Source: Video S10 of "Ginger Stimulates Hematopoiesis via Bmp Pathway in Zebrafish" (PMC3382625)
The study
The authors treat zebrafish embryos with ginger extract or one of its compounds, 10-gingerol, and test whether these affect blood formation, in normal embryos and after chemically induced anaemia, and whether Bmp signalling is involved.

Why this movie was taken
It belongs to a set used to count blood cells passing through a stretch of the caudal artery (the dorsal aorta in the tail, beyond the proctodeum). The embryo is Tg(gata1:dsRed), in which erythroid cells are fluorescent (shown here in greyscale). It was given phenylhydrazine (0.5 µg/ml, destroys red cells) from 33 to 48 hpf, washed, then kept from 54 hpf in 10-gingerol (1 µg/ml) plus dorsomorphin (0.1 µM, a Bmp type I receptor kinase inhibitor). It was anaesthetised and filmed at 6 dpf. Single panel, fluorescence microscope, 100 frames at 40 frames/s (2.5 s); the stated field is 327 x 246 µm. No labels, clock or scale bar are visible in the frames supplied; vessels and orientation are not marked.

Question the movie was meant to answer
How many fluorescent cells pass through the filmed stretch of artery under this combined treatment, and how fast do they move?

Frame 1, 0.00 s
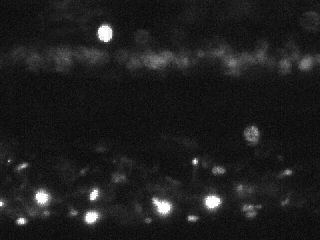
The circulation in the tail of a 6-day zebrafish larva is on view. The heart drives erythroid cells tailward through the caudal artery beneath the notochord, and they return through the more ventral caudal vein. Between these vessels lies the caudal haematopoietic tissue, a niche where larval blood progenitors expand and mature. Only cells that have activated gata1, the erythroid master regulator, should carry dsRed, so plasma and vessel walls stay dark. Phenylhydrazine oxidises haemoglobin and destroys red cells, forcing the larva to rebuild its supply. The experiment asks whether 10-gingerol still supports that recovery when dorsomorphin blocks Bmp type I receptors. The readout is cell passage, which depends on both cell number and heart-driven speed.

Anatomy is inferred here: the broad dark band is probably the notochord, the hazy strip along one side the ventral spinal cord (weak off-target reporter or autofluorescence), and the scattered signals on the other side the vessel and niche region. That region holds a few very bright round cells among smaller, dimmer bodies, with no dense column of erythrocytes in the expected arterial path. One mottled round cell lies near the notochord's ventral edge. Labelled blood therefore looks sparse, but a single frame cannot separate circulating from lodged cells, or show flow.

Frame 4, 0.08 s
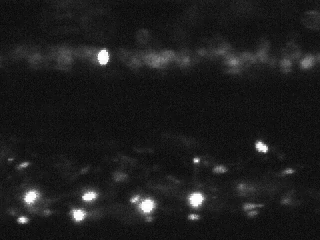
The heart is driving labelled blood through several parts of the tail circulation. Four very bright cells in the ventral region travel the same way, parallel to the notochord, by about 12-19 µm in 0.075 s, and together quicken from roughly 120-200 to 200-290 µm/s. A fifth cell crosses the spinal cord strip ventrally at up to about 400 µm/s, also gaining speed. Such shared acceleration probably reflects one cardiac pulse, though three steps cannot establish a rhythm.

The first group is probably in the caudal vein, which would place the head in their direction of travel. The fifth is probably descending an intersegmental vein. A small, dim body just beneath the notochord moves the opposite way at about 0.5-0.6 mm/s, where the caudal artery should run, so it is probably the first sign of arterial flow. The mottled cell moves ventrally and also tailward, becoming compact and brighter, as a flattened erythrocyte would when turning edge-on; refocusing could contribute. Its vessel is uncertain.

Most other dim bodies hold position, consistent with niche-resident or lodged cells. Labelled circulation looks sparse.

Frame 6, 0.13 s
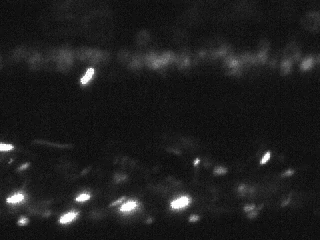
A new erythroid cell has entered the likely caudal artery, the first entry of the recording. It is weakly fluorescent, smeared into a streak by its speed, and advances about 37 µm in one 0.025 s step, roughly 1.5 mm/s, against the direction of the ventral cells. A brighter cell follows along the same path, only partly in view. The dim cell already ahead on that line makes only about 0.65 mm/s, perhaps because it rides nearer the wall. This opposing traffic supports the proposed artery-vein layout and head direction, and begins the passage count.

The bright ventral cells continue headward more slowly, at about 100-400 µm/s, and no longer accelerate together, as expected if the pulse is levelling off in the wide, low-pressure vein. Meanwhile the cell descending from the spinal cord reaches about 500 µm/s on the notochord's flank, strengthening the case for an intersegmental vein. The formerly mottled cell keeps moving ventrally at about 240 µm/s, thin and changing its tilt, probably a flattened erythrocyte tumbling through a link toward the venous plexus.

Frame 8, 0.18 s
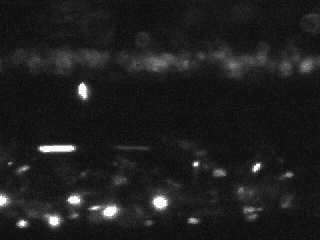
The heart's pulse is at strong flow in the caudal artery while it fades in the vein. The second, bright erythroid cell has now fully entered and runs tailward beneath the notochord at about 1.3 mm/s, behind the fainter cell at about 1.6-1.7 mm/s, so two labelled cells have entered the artery so far. Both are similarly smeared by motion, so their brightness gap probably reflects different dsRed content, perhaps maturity, although depth could contribute.

The large venous cells still travel headward but decelerate, the fastest from about 470 to 370 µm/s and a slower neighbour from 230 to 150, rounding up as their smear shortens. The cell in the likely intersegmental vein also slows, to about 300-330 µm/s. A shared slowdown fits an ebbing pulse that the compliant vessels have delayed and damped.

The tumbling cell now moves ventrally and headward at about 250-280 µm/s, supporting a route into the venous plexus. The dimmer ventral bodies stay put, probably niche-resident or lodged.

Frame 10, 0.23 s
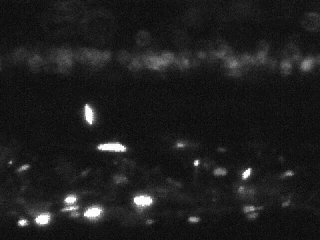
The caudal artery's flow is now decelerating while the intersegmental vein speeds up again. The bright erythroid cell slips from about 1.15 to 1.05 mm/s, and the fainter one ahead from about 1.05 to 0.85, its smear shortening and its image sharpening. No new labelled cell enters the artery, so the count stays at two. This probably marks the passing of peak ejection, with arterial recoil keeping blood moving tailward.

The intersegmental cell recovers to roughly 450-520 µm/s down the notochord's flank. One large venous cell regains about 350 µm/s headward, while two others and the smaller cell slow between steps, and a thin, dim cell overtakes them at about 500. The shared ebb in my last note was therefore not sustained. The arterial pulse may be reaching the veins late through capillary-sized vessels, but the different speeds also fit different positions or channels within the plexus.

The tumbling cell continues toward the plexus at about 210-260 µm/s, past dim bodies that stay in place.

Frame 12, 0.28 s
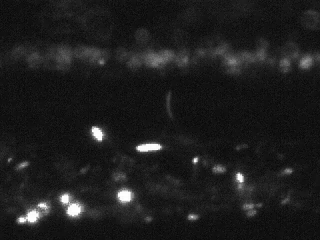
The caudal artery is now feeding a side branch. The faint erythroid cell leaves the arterial path and turns dorsally along the notochord's flank, stretched into a curved streak that rises at about 1.1 mm/s in the last step. This is probably an intersegmental artery, the supply counterpart of the vein carrying the bright cell down. Its earlier slowing may therefore partly reflect the branch mouth, rather than only an ebbing pulse, and it will not exit through the artery downstream.

The bright arterial cell does keep decelerating, from about 0.85 to 0.7 mm/s, so late-beat decline remains likely. The dim cell that was already in the artery at the start runs tailward past the branch mouth at about 0.4 mm/s, slower than when the pulse crested.

The descending cell slows from about 500 to 350 µm/s, while two large venous cells hold about 350-400, suggesting damped venous flow. The thin cell there turns from edge-on to a mottled disc, supporting the flattened-erythrocyte reading.

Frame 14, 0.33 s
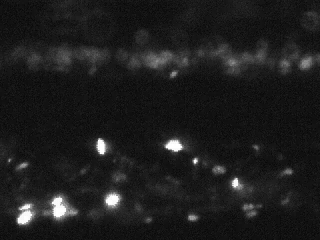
The heart is probably between ejections, because flow is falling in arterial and venous vessels alike. The bright erythroid cell in the caudal artery slows from about 0.55 to 0.45 mm/s and its streak shortens. The faint cell climbing the intersegmental artery drops from 1.1 to about 0.5 mm/s as it reaches the ventral edge of the spinal cord. That cell is now well past the branch mouth, so branching alone cannot explain its slowing. Flow stays tailward, as expected if arterial recoil sustains it.

The bright cell in the intersegmental vein eases to about 250 µm/s, and a dim cell leaves the spinal cord above it at 230-280, probably following the same vein. The tumbling cell slows to 120-170, while the large venous cells keep about 250-310, the least changed, consistent with a damped pulse.

The dim body ahead in line with the artery continues tailward at about 280-300 µm/s, so it is probably a third arterial cell. No new cell enters; observed entries remain two.

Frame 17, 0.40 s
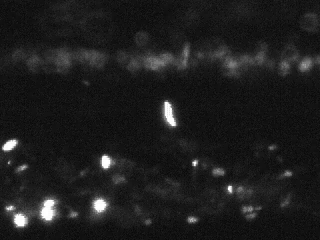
The caudal artery now sends its second labelled cell into the same side branch. The bright erythroid cell slows to about 0.22 mm/s at the mouth, then turns dorsally, lengthens and climbs the notochord's flank at about 0.5 and then 0.75 mm/s, so its earlier slowing was probably partly branch entry, not only an ebbing pulse. The fainter cell ahead slows to about 0.24 mm/s, then smears into a streak beside the spinal cord, which may mean a new ejection is reaching this intersegmental artery.

The artery does not yet confirm that: a third labelled cell enters at only about 0.3-0.4 mm/s, and the dim cell downstream drifts at about 0.2. Entries rise to three, but the first two will not reach the distal artery.

Venous flow ebbs later, the large cells slowing from roughly 150-230 to 50-130 µm/s. The intersegmental-vein cell, at about 200 µm/s, passes ventral to arterial level, supporting drainage into the plexus.

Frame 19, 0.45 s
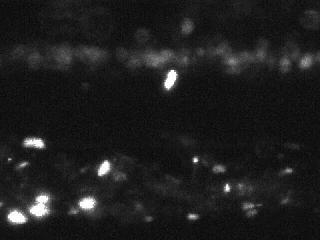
The heart has probably begun another ejection, because both labelled cells in the caudal artery now accelerate tailward together. The cell that entered last rises from about 0.37 to 0.63 mm/s, while the dim one downstream goes from roughly 0.26 to 0.57 and stretches into a faint smear. Their wide separation makes a shared pressure rise more likely than a local change in vessel width. This supplies the arterial evidence missing last time and supports the dim cell as arterial. No new cell enters, so the count stays at three.

The intersegmental artery does not simply follow: its bright cell climbs steadily at about 0.65-0.7 mm/s to the spinal cord, whereas the fainter one passes dorsal to it, slows to about 0.4 and rounds up, perhaps nearing the dorsal longitudinal vessel.

Venous cells keep draining headward unevenly, at about 50-270 µm/s; the trailing large cell has recovered most. The dimmer niche bodies stay put relative to the tissue.

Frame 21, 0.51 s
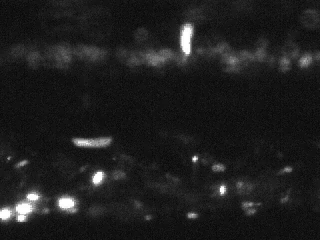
The heart's new ejection is now spreading through the whole tail circulation. The third labelled cell to enter the caudal artery accelerates from about 0.63 to 1.0 and then 1.3 mm/s, its smear lengthening. The dim arterial cell downstream reaches the field's tail end and is all but gone, probably the first labelled cell to leave through the distal artery. No other cell enters, so the count stays at three.

The intersegmental artery follows this time: its bright cell crosses the spinal cord at about 0.8, then 1.0 mm/s, while the fainter one dorsal to it blurs away near 0.35.

Drainage quickens with little delay. The cell descending toward the plexus edges up to 210-250 µm/s, a dim cell above it rises from about 190 to 400, and the trailing large venous cell reaches 380-450. As large cells move headward they uncover small bodies that stay still, which supports lodged or niche-resident cells beside the flow. The previous fast arterial phase was near 0.15 s, so one beat probably lasts about 0.35-0.4 s.

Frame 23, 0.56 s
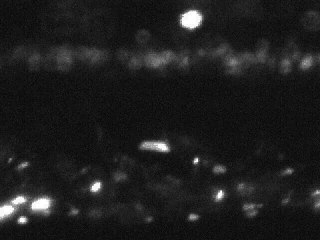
The heart's second pulse has probably just crested in the caudal artery while drainage runs fast. The third labelled cell reaches about 1.35 mm/s, then eases to 1.2 as its smear shortens, and is just coming up to the branch mouth that the first two entered. No other cell enters, so the count stays at three.

Dorsal to the spinal cord, the bright intersegmental cell drops from about 0.7 to 0.15 mm/s and rounds up. The artery is still fast, so the cause is probably local: a turn into the dorsal longitudinal vessel, where its fainter predecessor also slowed.

In the vein, the trailing large cell peaks near 540 µm/s, and bright signal from one or two returning cells enters from the tail. A very faint streak descends the likely intersegmental vein at 0.7-0.8 mm/s, while the bright cell ahead, nearing the plexus, manages only about 190 µm/s. The large cells uncover more stationary bodies, again consistent with lodged or niche-resident cells.

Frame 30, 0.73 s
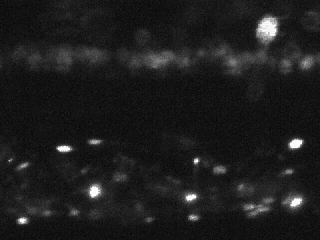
The labelled blood now appears to complete a short arteriovenous circuit. The bright erythroid cell that climbed the intersegmental artery runs tailward along the dorsal longitudinal vessel, reaching about 0.9 mm/s, slows to 0.2 as its mottled disc turns, then heads ventrally. A faint disc ahead emerges below the spinal cord and descends at about 0.38 mm/s, probably in the receiving intersegmental vein, and may be its fainter predecessor.

The second pulse wanes in the caudal artery: the third cell, unlike the first two, passes their branch mouth and stays in the artery, falling steadily from about 1.15 to 0.47 mm/s. Two more enter and also slow, raising entries to five. Similar speeds near 0.33 s support a beat of roughly 0.4 s.

The trailing large venous cell leaves headward at 0.5-0.6 mm/s, while new arrivals from the tail follow at only 0.2-0.35. The earlier bright intersegmental-vein cell almost stops at the plexus, perhaps held at a junction or briefly lodged, although another bright cell there drifts headward at about 0.2.

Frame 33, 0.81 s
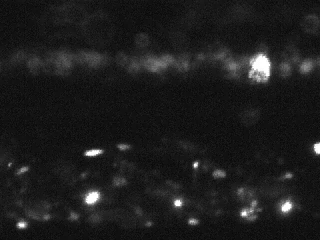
The heart is probably in late relaxation, because labelled flow is slow but still tailward throughout the caudal artery. The third erythroid cell eases from about 370 to 330 µm/s and begins leaving at the tail end, apparently the second labelled cell to exit by the distal artery. The two cells behind level off near 350-450 µm/s and tumble, and nobody follows them in, so entries stay at five. Arterial recoil probably sustains this flow until the next ejection.

The bright cell now descends past the spinal cord at 400-575 µm/s, behind the faint disc at 230-370 on the notochord's flank. Their shared path strengthens the intersegmental-vein reading; speeds here allow for a ventral shift of the whole tail.

Venous return ebbs, with bright cells slowing from about 190 to 160 and 120 to 90 µm/s. The cell that had stalled at the plexus turns and creeps headward below 60 µm/s, so it is probably delayed rather than firmly lodged.

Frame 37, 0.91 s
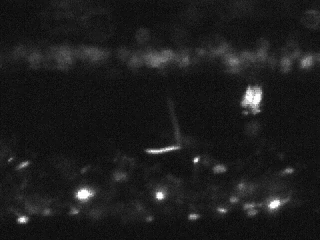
The heart ejects again, and the whole tail circulation speeds up almost together. Both erythroid cells left in the caudal artery accelerate, the bright one from about 0.45 to 1.1 mm/s and the dimmer one ahead from 0.4 to 1.0. The dimmer cell then turns dorsally as a streak at roughly 1.2-1.5 mm/s, apparently into the branch its predecessors took, so this intersegmental artery again diverts labelled blood. The previous ejection began near 0.43 s and this one near 0.86, giving a beat of about 0.43 s (roughly 140 per minute). The third cell has left through the distal artery, making two exits; entries stay at five.

Allowing for a small dorsal shift of the tail, the bright descending cell goes from about 300-340 to 500 µm/s, and venous cells from roughly 30-130 to 160-240. The bright cell held at the plexus mouth joins this surge, moving off headward at about 160 µm/s, so it was delayed rather than lodged. A small cell that came from the tail slips headward past a ventral cluster at up to 340 µm/s and leaves stationary bodies behind.

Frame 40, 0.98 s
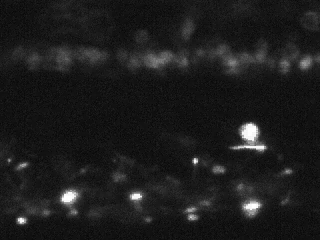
The heart's new ejection is near its crest in the caudal artery, and the bright erythroid cell shows it, holding about 1.1 mm/s and then reaching 1.2. It passes the intersegmental branch mouth and continues tailward, as the third cell did. Of five entries, three have therefore turned up this branch and two have stayed in the artery, so the branch is probably a major local outlet. No new cell enters.

The dim cell ahead confirms that route: it climbs past the spinal cord at roughly 1.5, 1.3, then 1.05 mm/s and rounds up dorsally, slowing where its predecessors did.

The bright descending cell moves at about 0.55 mm/s, then 0.3, as it comes level with the artery. The arterial cell runs past it uninterrupted, so they probably lie at different depths.

Venous return also quickens. The middle large cell rises from about 0.28 to 0.4 mm/s, and two smaller cells slide headward at 0.3-0.5, whereas the headmost large cell stays near 0.2.

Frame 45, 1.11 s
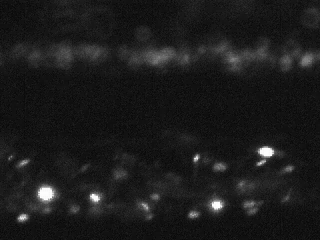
The heart's third pulse is past its crest in the caudal artery. The last bright erythroid cell falls from about 1.25 to 0.75, then roughly 0.6 mm/s, and leaves at the tail end, making three distal exits. Behind it only a barely detectable streak enters at about 0.6-0.7 mm/s, probably a cell with very little dsRed, and it fades from view too soon to count. Clear entries stay at five, and no clearly labelled cell remains in this stretch. The crest comes about 0.43 s after the previous one, supporting that beat length.

The pair from the intersegmental vein slows too, allowing for tail movement. The bright cell drops from about 290 to 150-200 µm/s and the fainter disc ahead from 260 to 140, before recovering slightly. That disc thins, brightens and turns headward as it descends, much as the first tumbling cell did, so both probably used the same link into the plexus.

Venous return is steadier: the large cells hold about 0.2, 0.34 and 0.2-0.35 mm/s headward, consistent with a damped pulse, and the trailing one uncovers stationary, probably lodged or niche-resident, bodies.

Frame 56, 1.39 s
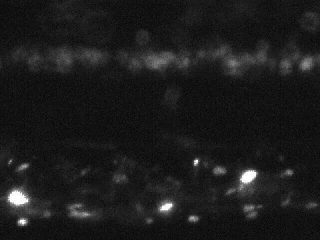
The heart completes its slack phase and ejects again, and the veins record it. The three large venous cells slow to roughly 25-80, 170-210 and 80-100 µm/s headward by 1.29 s, then recover together to about 120-140, 280-330 and 200-250. Two small neighbours quicken to 350-400. The bright cell from the intersegmental vein creeps at 50-65 µm/s, allowing for tail movement, then turns ventrally and headward at about 230 into the plexus. Recovery near 1.29 s fits an ejection 0.43 s after the last, supporting about 140 beats per minute.

The caudal artery shows its own response from about 1.34 s, when a very faint, long streak enters beneath the notochord and runs tailward at roughly 1.6 mm/s, probably a sixth entry but needing confirmation.

A dim, blurred erythroid disc descends past the spinal cord at roughly 300, then 500 µm/s. It lies headward of the earlier pair, along almost the same line as the branch by which cells climbed, so it is probably in a vein on the opposite side of the tail; opposing intersegmental vessels only weakly share identity in other larvae (PMC6737902). It may be the fourth arterial entry returning.

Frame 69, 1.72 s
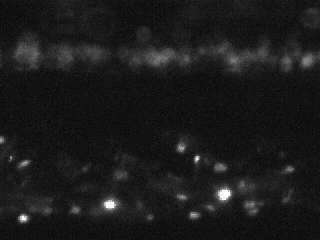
The heart's fourth pulse fades across the tail. The sixth arterial entry is confirmed: the faint erythroid cell averages about 1.2 mm/s at first, slows to 0.85 and then 0.7 as its streak shortens, and leaves at the tail end, the fourth distal exit. A still fainter streak runs ahead of it, too weak to count, so the tally is of clearly labelled cells only.

A seventh labelled cell appears at arterial level at the head end and almost immediately climbs the notochord's flank at about 400-580 µm/s, opening into a mottled disc before overlapping the spinal cord. It probably entered another intersegmental artery, so this stretch loses cells through more than one outlet. A compact cell now at the same edge may be an eighth entry.

The headmost large venous cell leaves; the other two slow from about 235 to 80 and below 30 µm/s, reaching slack about 0.43 s after the last recovery began. Allowing for tail movement, the descending disc falls from about 400 to 100 µm/s, brightens and edges tailward. It turns as the first tumbling cell did but some 75 µm nearer the head, so it is probably entering a separate plexus link.

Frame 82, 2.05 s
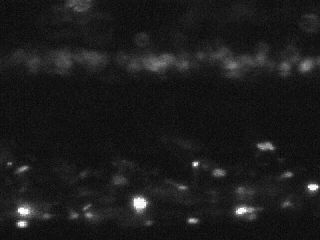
The heart's fifth pulse crosses the tail, and the eighth arterial entry is confirmed. That erythroid cell accelerates to about 1.2-1.4 mm/s as a long streak, then slows from 0.8 to roughly 0.4 mm/s as it shortens and tilts, passing the first branch mouth. Ejection near 1.72 s fits the 0.43 s beat. No other clear cell follows.

The large venous cells recover from about 50-200 to 340-375 µm/s headward, just behind the arterial crest, and still make 220-290 as the artery slackens, again suggesting a damped pulse. A new bright cell returns from the tail at 0.35-0.5 mm/s, while another, closer to the artery, creeps in below 0.1.

The descending disc thins, slips past a stationary bright cell and turns ventrally and headward into its own plexus link, about one segment headward of the one used earlier, then almost stops there. The seventh cell crosses the spinal cord at about 0.85 mm/s. A disc then runs tailward dorsally, slowing from 0.6 to 0.2, probably the same cell in the dorsal longitudinal vessel, although it briefly left view.

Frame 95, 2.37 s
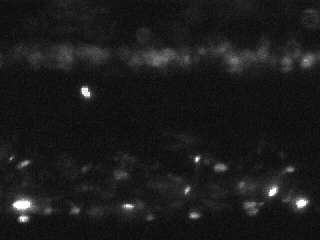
The heart's sixth pulse crosses the tail while this stretch of caudal artery carries no clearly labelled cell for most of the beat. The eighth erythroid cell moves at about 0.4 mm/s, then stretches into a long streak near 2.15 s and leaves at the tail end, the fifth distal exit. That acceleration comes 0.43 s after the last, as predicted. Entries stay at eight.

The disc in the dorsal vessel, probably the seventh cell, shows the same pulse. It turns ventrally and speeds from about 0.2 to 0.5 mm/s past the spinal cord, then eases to 0.3 on the notochord's flank. It turns compact and bright, strengthening the arteriovenous loop.

Venous return follows: one large cell rises from about 0.2 to 0.65 mm/s headward, and another from 0.25 to 0.4, uncovering stationary bodies. The cell nearer the artery only reaches 0.25, probably in a slower channel. The erythrocyte that came down the opposite intersegmental vessel stays held at its plexus link through the whole beat, turning but advancing only a few micrometres. A circulating cell can thus stop among the dim bodies, so some of them may be lodged blood. Two small dim cells move headward, so not every dim body is fixed.

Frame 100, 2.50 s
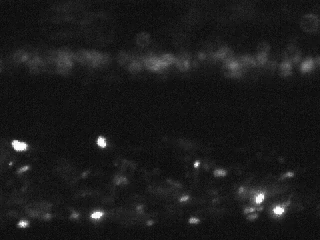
The heart's sixth pulse runs down in artery and veins alike, and the recording ends in the slack before the next ejection, due near 2.58 s. A ninth labelled cell, large and very bright, enters the caudal artery at only about 0.42-0.47 mm/s, as expected of late-beat flow. Allowing for a small ventral tail shift, the probable seventh cell descends at about 0.45, then 0.26 mm/s to arterial level, drifting tailward like its predecessors, so its loop is nearly closed.

One large venous cell leaves headward at 0.4-0.6 mm/s, while the three behind it slow together to about 0.05-0.16. The cell held at its plexus link has still not moved on.

The tally is nine clear arterial entries in 2.5 s, about 3.6 per second: four left distally, three climbed the first branch, one took another and one remains. The fifth distal exit was already in view at the start. At least two much fainter cells were left out. Pulsatile flow persists, with cells from about 0.2 to nearly 2 mm/s, but labelled blood looks sparse. Only comparison with control and 10-gingerol-only larvae could link that to Bmp blockade.

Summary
The heart drives gata1-dsRed erythroid cells tailward in the caudal artery, and they return headward through the veins beside the haematopoietic niche. Anatomy is inferred, largely from this opposing traffic. Arterial accelerations near 0.43, 0.86, 1.72 and 2.15 s, plus venous recovery near 1.29 s, indicate a beat of about 0.43 s, or 140 per minute. Arterial cells reach 1.2 mm/s or more near crests and slow to about 0.2-0.5 between them, yet keep moving tailward, probably by elastic recoil. Venous flow is slower and partly damped.

A branch, probably an intersegmental artery, diverts cells at about 0.28, 0.38 and 0.9 s. The bright second cell runs dorsally at 0.56 s, descends past the notochord around 0.8-1.1 s and turns into the venous plexus by 1.39 s, revealing a local loop. Cells drain into the plexus through three separate links about 75-85 µm apart, probably one per body segment. Other cells pass straight down the artery. Dim ventral bodies remain throughout, consistent with niche-resident or lodged cells.

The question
The movie answers this partly. I count nine clear labelled entries in 2.5 s, about 3.6 per second. At the distal end five cells leave, about 2 per second, including one already inside at the start. The result therefore depends on where the counting line lies relative to the branches. Frames near 0.13-0.28, 0.56, 1.34-1.72 and 2.50 s show passage; 1.11 s shows no clearly labelled cell. Typical speeds are 0.2-1.35 mm/s, with faint streaks up to nearly 2. At least two barely detectable streaks were not counted, so nine is a lower bound. Against single 6-day larvae from the same set, with one detection rule at fixed lines, this artery gives 3-6 passages, the anaemic larva 6-9, the 10-gingerol larva 13-19 and the normal one about 19-24 where cells separate. So it looks sparse, nearer the anaemic larva. That would fit a blocked recovery but does not show it: there is one larva each, display contrast differs, and the captions of the anaemic and 10-gingerol movies do not match what they show.

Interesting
1. One branch took three of the first five arterial entries, but none of the later cells that passed it. Local resistance or a cell's position in the stream may set this split, though chance could explain it. I am confident of the diversion, not of a bias. Longer recordings with labelled endothelium and plasma tracer would test it.

2. Circulating cells differ greatly in brightness, even at similar speeds (the first two entries), down to streaks near the detection limit. This could separate older survivors from newly made cells, or reflect reporter level or depth. The difference is clear; its cause is uncertain. Photoconverting erythroid cells after phenylhydrazine, then sorting and staging them, would test it.

3. Small labelled bodies stay put ventrally from 0 to 2.50 s while blood passes. They could be niche erythroid progenitors, lodged damaged cells or macrophages holding red-cell debris. One cell that descended from the dorsal side stops at its plexus link near 2.0 s and is still there at 2.50 s, so lodging of blood cells is plausible. Immobility over 2.5 s is certain; identity is not. Hours-long imaging with endothelial and macrophage reporters, with and without dorsomorphin, would distinguish these.

